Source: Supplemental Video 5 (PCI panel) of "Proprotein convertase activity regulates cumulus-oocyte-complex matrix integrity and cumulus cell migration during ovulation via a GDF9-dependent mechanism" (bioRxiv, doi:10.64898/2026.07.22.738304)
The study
The authors ask what proprotein convertases (PCSKs, enzymes that cleave precursor proteins) do in cumulus cells, the cells surrounding the oocyte, around ovulation. They collect cumulus-oocyte complexes (COCs) from hormone-primed CD-1 mice and mature them in vitro with a pan-PCSK inhibitor (PCI, 10 µM) or DMSO.

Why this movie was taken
It belongs to an experiment in which COCs were cultured with or without PCI and with or without recombinant mouse GDF9 (500 ng/mL), an oocyte-secreted factor. Going by the file name and the 'PCI' label, this is the arm with PCI and no added GDF9. Unstained COCs are imaged by brightfield in an EmbryoScope+ time-lapse incubator at 37°C. Eight panels (Well 1 to Well 8) each show one COC in its own round microwell; the ninth position is blank. The printed clock runs from 0.2 h to 16.0 h over 71 frames. No scale bar.

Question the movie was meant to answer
How do the cumulus cells and the complex as a whole look and behave over 16 h with PCI, for comparison with the other arms?

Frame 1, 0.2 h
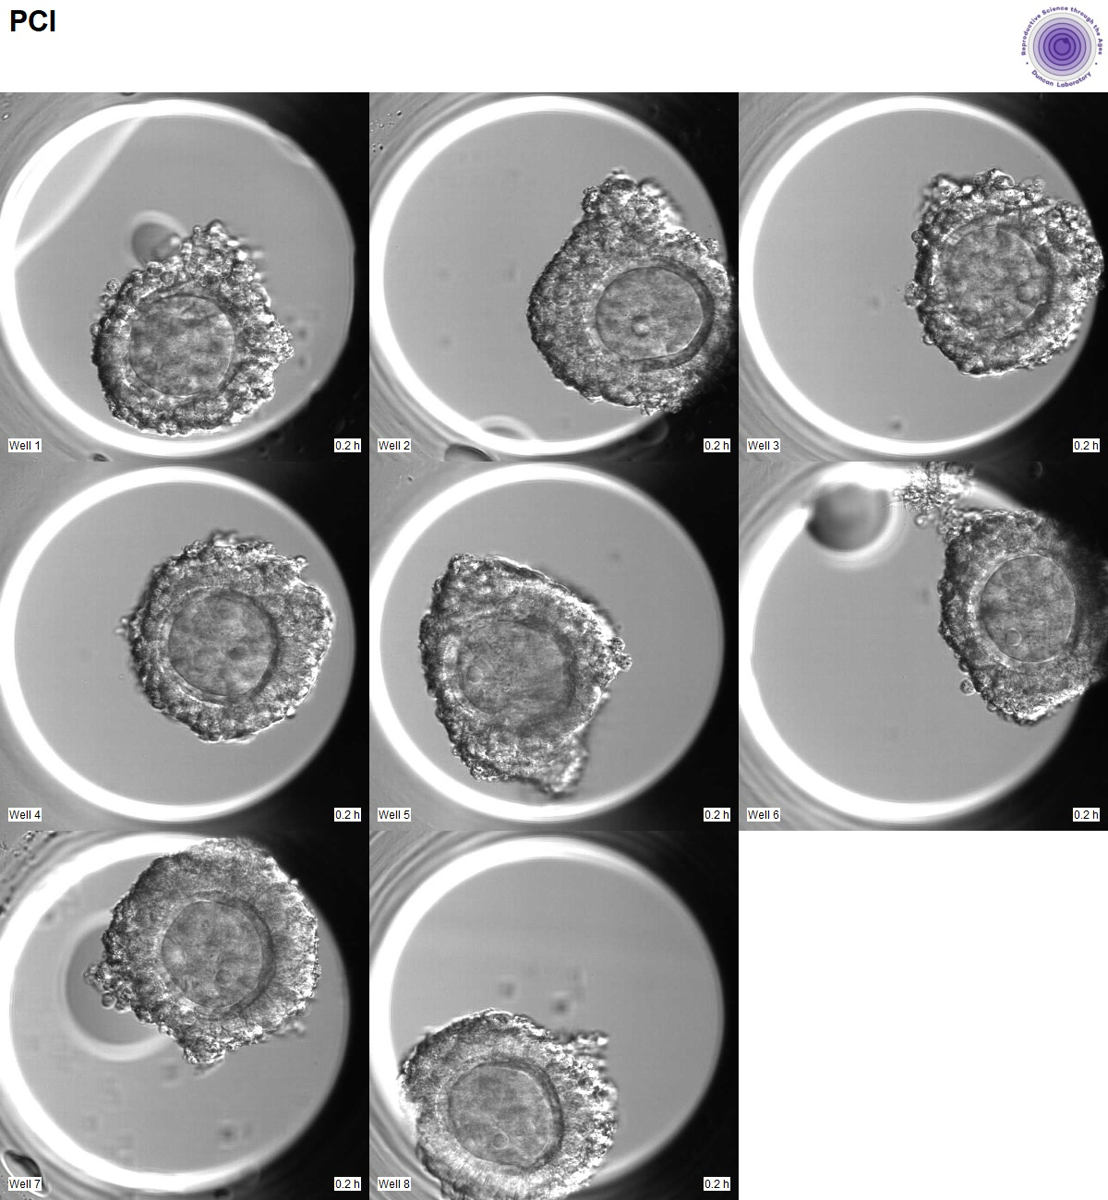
Each microwell holds one cumulus-oocyte complex: a large oocyte inside its zona pellucida, wrapped in several layers of somatic cumulus cells. In other work, cumulus cells reach through the zona with fine projections that form gap junctions with the oocyte and help hold it in meiotic arrest. An ovulatory stimulus, relayed by EGF-like factors, makes them secrete hyaluronan, which proteins such as TNFAIP6 and PTX3 crosslink into a swelling matrix. Oocyte GDF9 enables this expansion through SMAD2/3 signalling. GDF9 is made as a precursor that furin-type convertases cleave, so a pan-PCSK inhibitor could weaken that signal, but it could also block other substrates such as matrix or adhesion proteins. Adding recombinant GDF9 in a sister arm asks whether GDF9 alone makes up the loss.

At 0.2 h the complexes are still unexpanded. The cumulus cells lie packed against one another and the zona, with little matrix visible between them, and rounded cells sit loosely at some edges, with a trailing clump in well 6. Cumulus thickness varies between complexes, so each is its own best baseline. A small round body inside the oocyte in wells 2, 5, 6 and 8 is probably the nucleolus of an intact germinal vesicle, suggesting that meiosis has not resumed there. Any PCI effect is too early to see.

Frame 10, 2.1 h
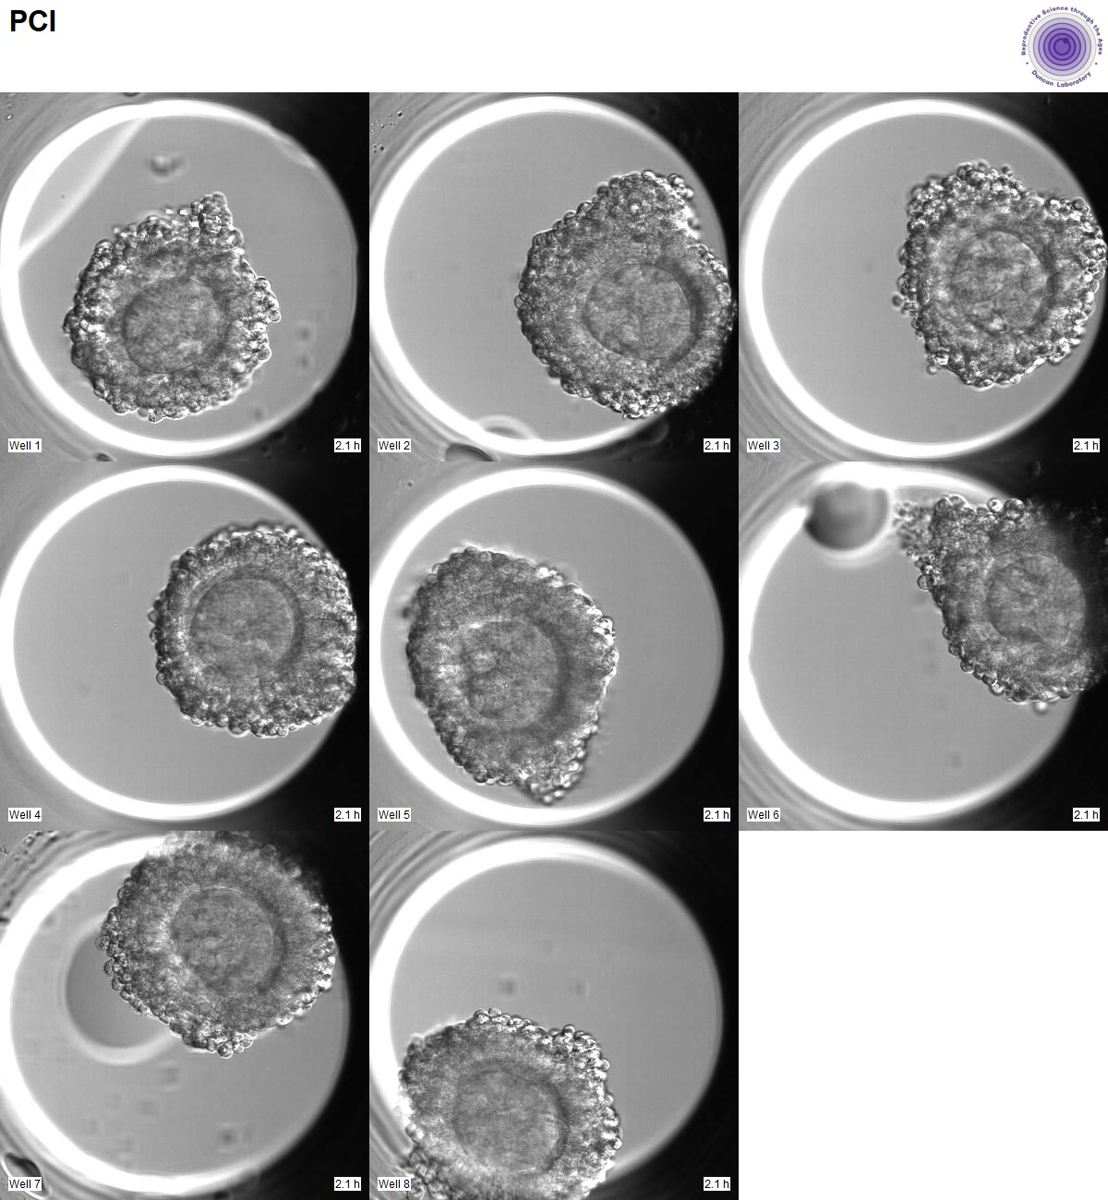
The cumulus cells are rounding up and the complexes are settling into more compact outlines, but true expansion has not begun. By about 1.4 h, individual cells bulge from the surface as a beaded rim, clearest in wells 1 and 4. The angular corners of well 5 soften, the protruding lobe of well 2 broadens into the main mass, and the trailing clump in well 6 draws closer to its complex. The cells are probably tightening their actomyosin cortex and readjusting contacts after handling and warming; early loosening under an ovulatory stimulus could also contribute. The complexes grow only slightly, and their cells still touch, without the clear gaps that swelling hyaluronan matrix would open, so this is not yet evidence of a PCI block.

Meanwhile the oocytes probably resume meiosis. The nucleolus-like body fades from wells 2 and 6 by about 0.8 h and from well 8 by about 1.0 h, while the oocyte rims in wells 2 and 8 stay sharp; well 5 loses it too, but its view changes at the same time. This fits germinal vesicle breakdown, which averages 0.9 h in denuded mouse oocytes matured in the same kind of incubator (PMC9562117). Rotation or a focal shift could hide a nucleolus in any one oocyte, but is less likely in several within the same half hour.

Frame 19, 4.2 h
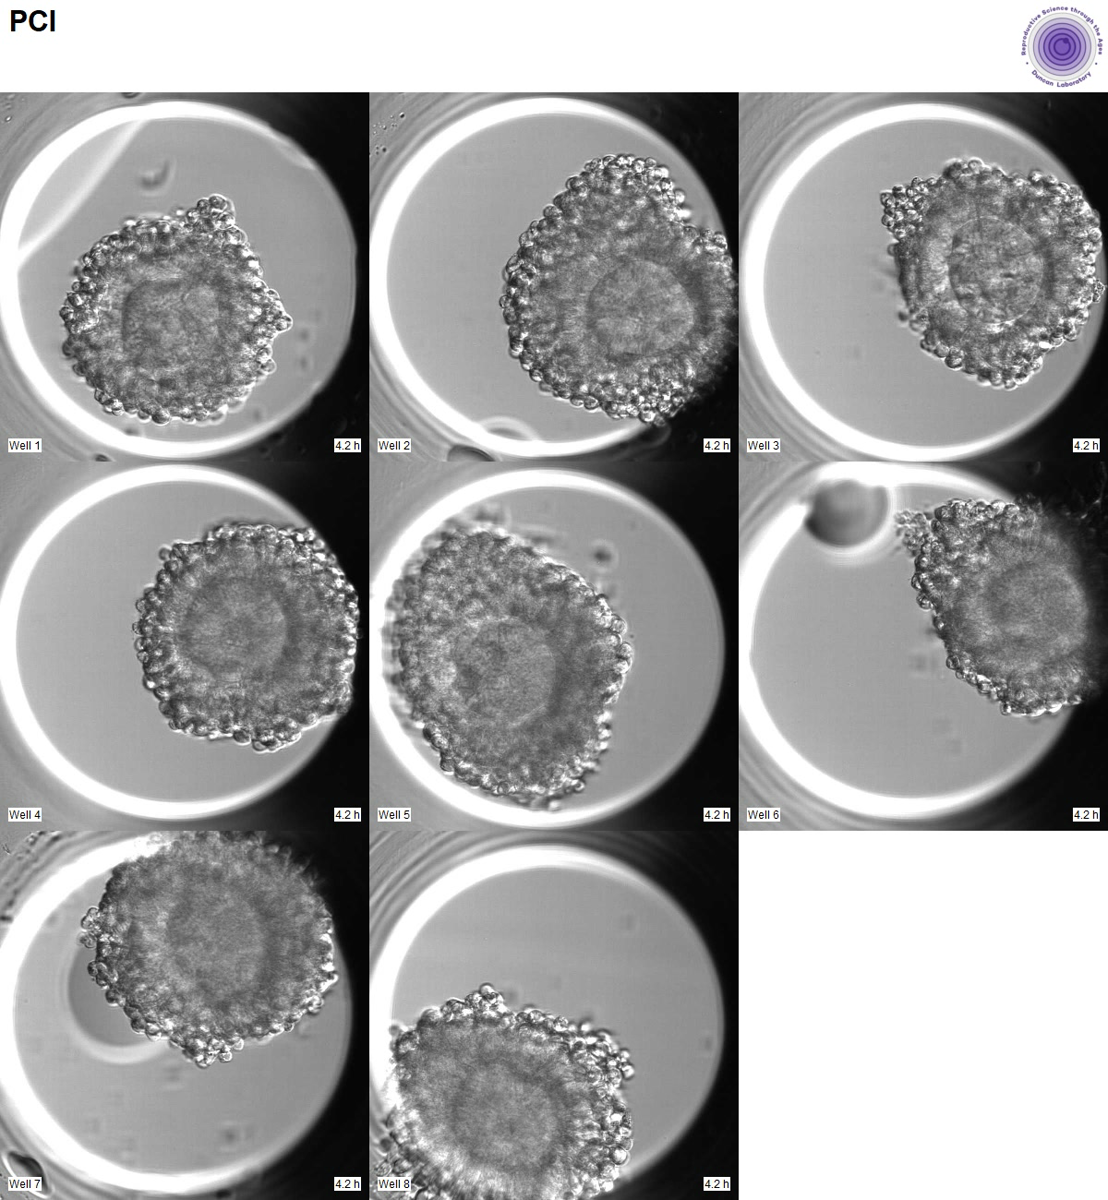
The cumulus layers are starting to loosen and swell, modestly and unevenly. The complexes in wells 2, 4, 5, 7 and 8 push their margins outward gradually, and well 5 fills out most, with blurred cells at its edge lying outside the focal plane. Wells 1 and 3 enlarge less overall, although well 3 gains a protruding cluster of rounded cells by about 3.5 h. Surface cells now stand out as separate spheres, and the inner cumulus of wells 7 and 8 looks radially streaked.

The cells are probably weakening their mutual contacts and beginning to deposit hyaluronan, but rounding and slumping in the well could also widen the outline. Most cells still touch, so little matrix has accumulated. Early loosening evidently proceeds with PCI present; whether it is slower or weaker than normal needs the DMSO arm. Thicker overlying cumulus and focus blur the oocytes, leaving meiotic stage unreadable.

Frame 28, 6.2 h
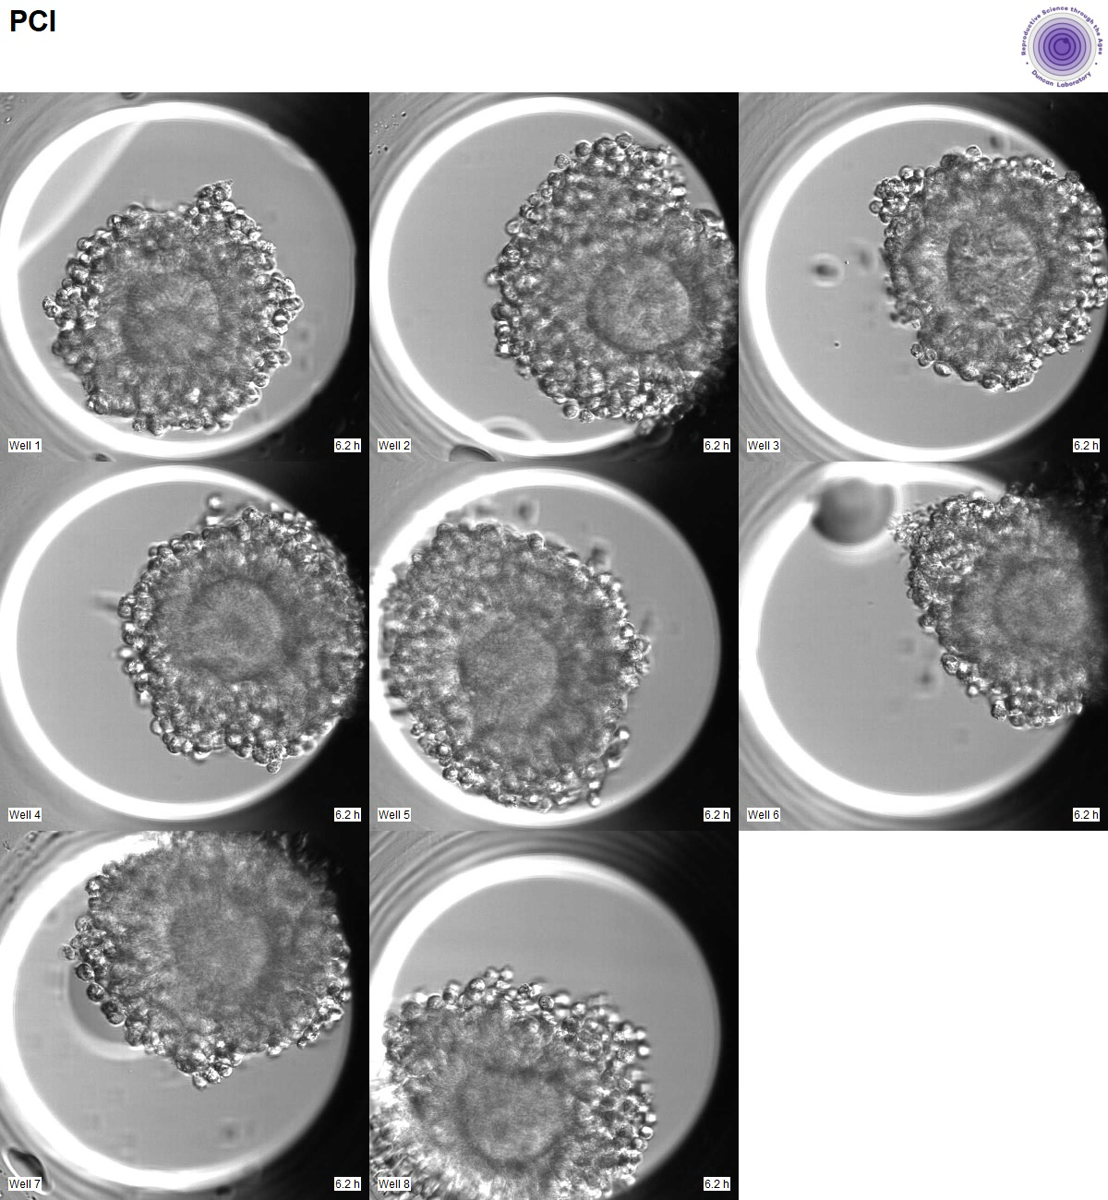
The cumulus cells keep loosening, mostly from the outside inward, and expansion is now under way: the projected area of wells 1 to 5 rises by roughly 10-25% in these two hours. In well 8, surface cells that touched at 4.2 h become a ragged fringe of separate spheres by about 5.5 h, with narrow gaps between some of them. Wells 1, 2, 4 and 5 push their margins outward, well 3 widens by about a tenth, and well 6, partly hidden by the well edge, changes least. Cells nearest the zona still form a dense, dark collar around the oocyte.

In other mouse COCs, expansion speeds up over the first 8 h (PMC9562117), so this timing is normal. The outer cells have probably begun to retain some hydrated matrix, although lost adhesion and continued rounding could open similar gaps. PCI therefore does not abolish early expansion. The three most cleanly outlined DMSO complexes gain somewhat more over the same window (about 26-40%), so a mild slowing is possible, but complexes vary too much to be sure.

Oocyte outlines are clearer in wells 2, 5 and 8. No germinal vesicle is seen, which fits its earlier breakdown, though overlying cells limit the view.

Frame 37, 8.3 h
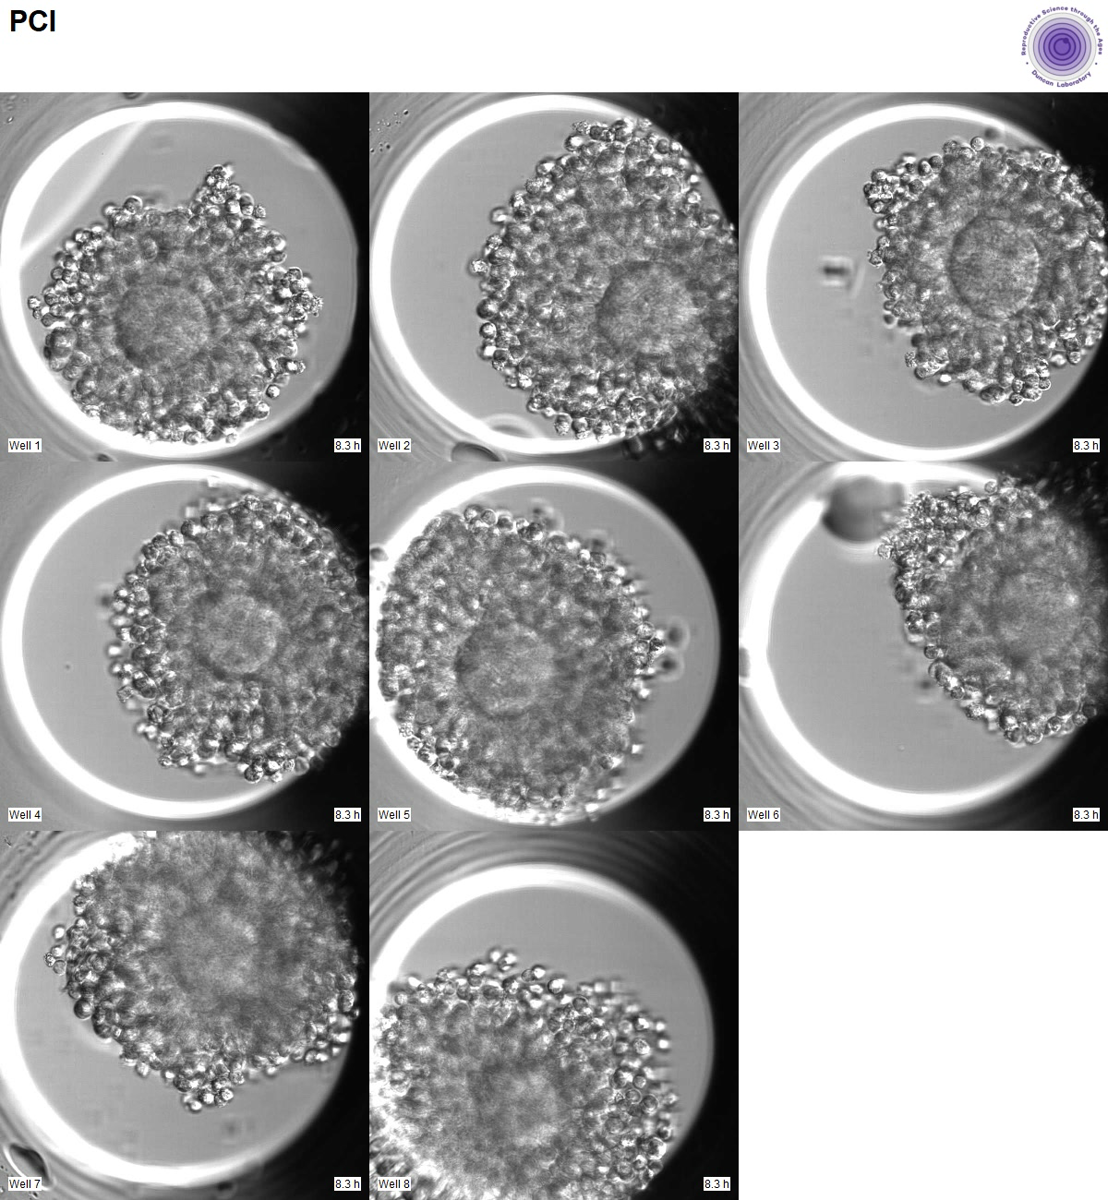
The cumulus cells are now separating deeper inside the complexes, so loosening no longer involves mainly the outer fringe. In wells 1, 2, 5 and 8, the streaked, blended inner cumulus becomes a mosaic of distinguishable rounded cells, and the dark collar around the oocyte looks less continuous, though focus contributes to this in well 8. Every complex widens gradually, without a sudden step, including the slower wells 3 and 6. Spaces open between outer cells in wells 1 and 8, yet the cells stay together as one mass.

The cells are probably depositing hyaluronan between the layers while reducing their mutual contacts; their continued cohesion fits some retained matrix, but residual adhesion could also hold them. Substantial expansion therefore proceeds with PCI present: wells 1 to 5 now cover about 1.5-1.8 times their starting area. Cleanly outlined DMSO complexes reach about 2 times by 8.5 h, others less, so at most a mild deficit is visible. Wells 1 and 5 now reach the microwell wall, which may limit further spreading. No polar body is identifiable, so how far meiosis has gone cannot be read.

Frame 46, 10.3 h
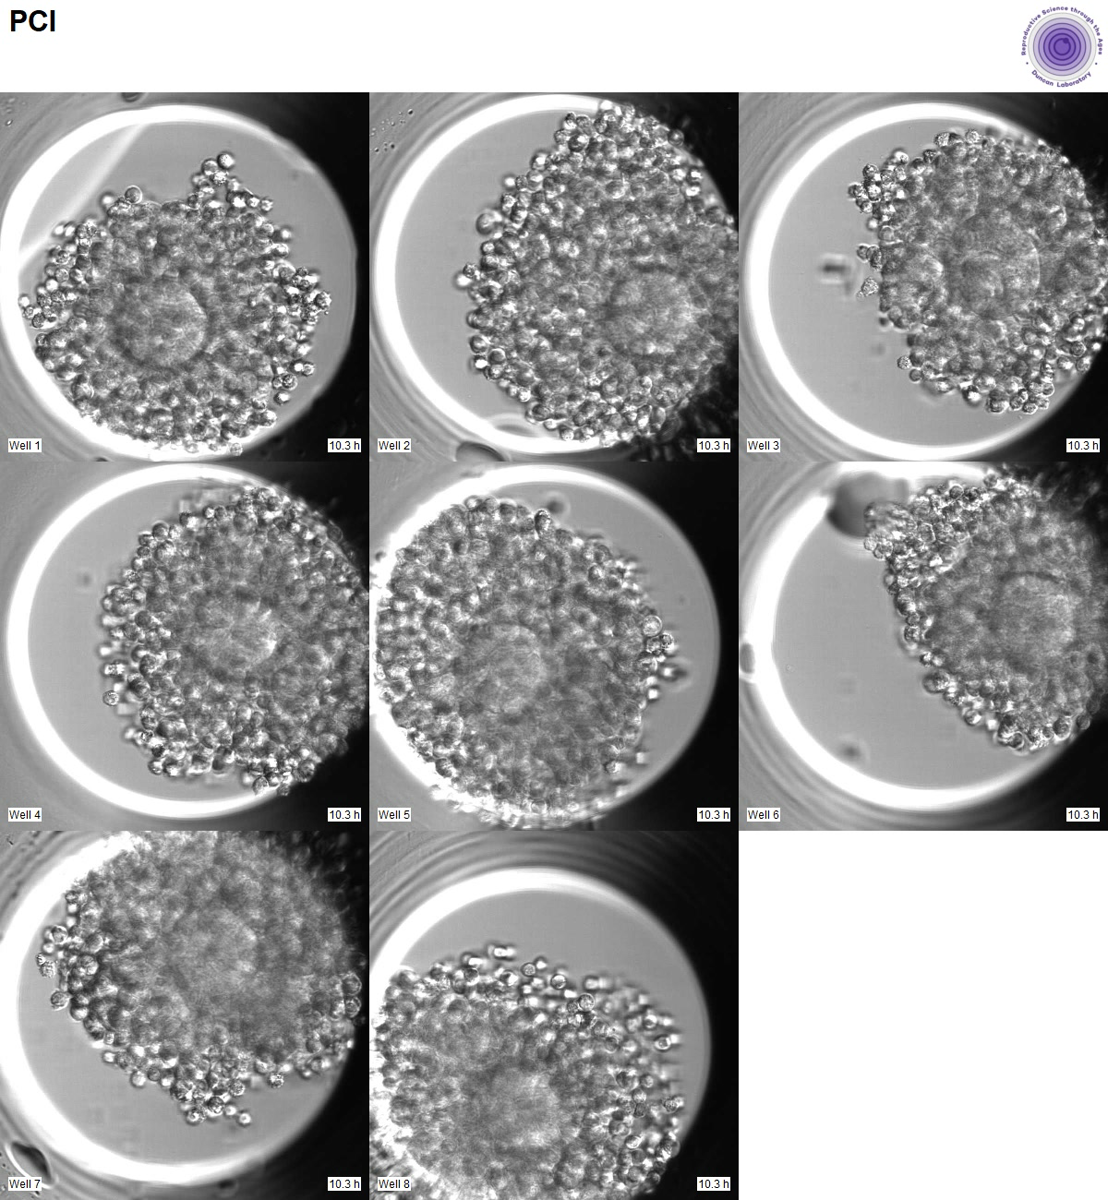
The cumulus cells keep separating while growth of the complexes slows: wells 1 to 5 add only about 6-11% in area, roughly half the earlier pace. Well 8 goes furthest: its outer cells now sit as individual spheres with clear medium-like gaps, yet hold their positions near the complex, which fits a transparent retained matrix. Loose fringes also open in wells 1, 3 and 7, while the margins of wells 4 and 5 advance slowly and much of well 6 stays tightly packed apart from its spreading upper lobe.

Hyaluronan is probably still accumulating, but unevenly. Where cells loosen without much outward movement, falling adhesion could contribute as much as matrix swelling; the wall also confines wells 1 and 5. Slowing after about 8 h is normal in mouse COCs (PMC9562117), and the DMSO complexes also vary in size and approach a plateau after about 10 h. Neither the slowdown nor the unevenness therefore points to a PCI defect. The oocyte boundary sharpens in wells 1, 4 and 6 but blurs in well 3, as overlying cells and focus change, and no polar body can be identified.

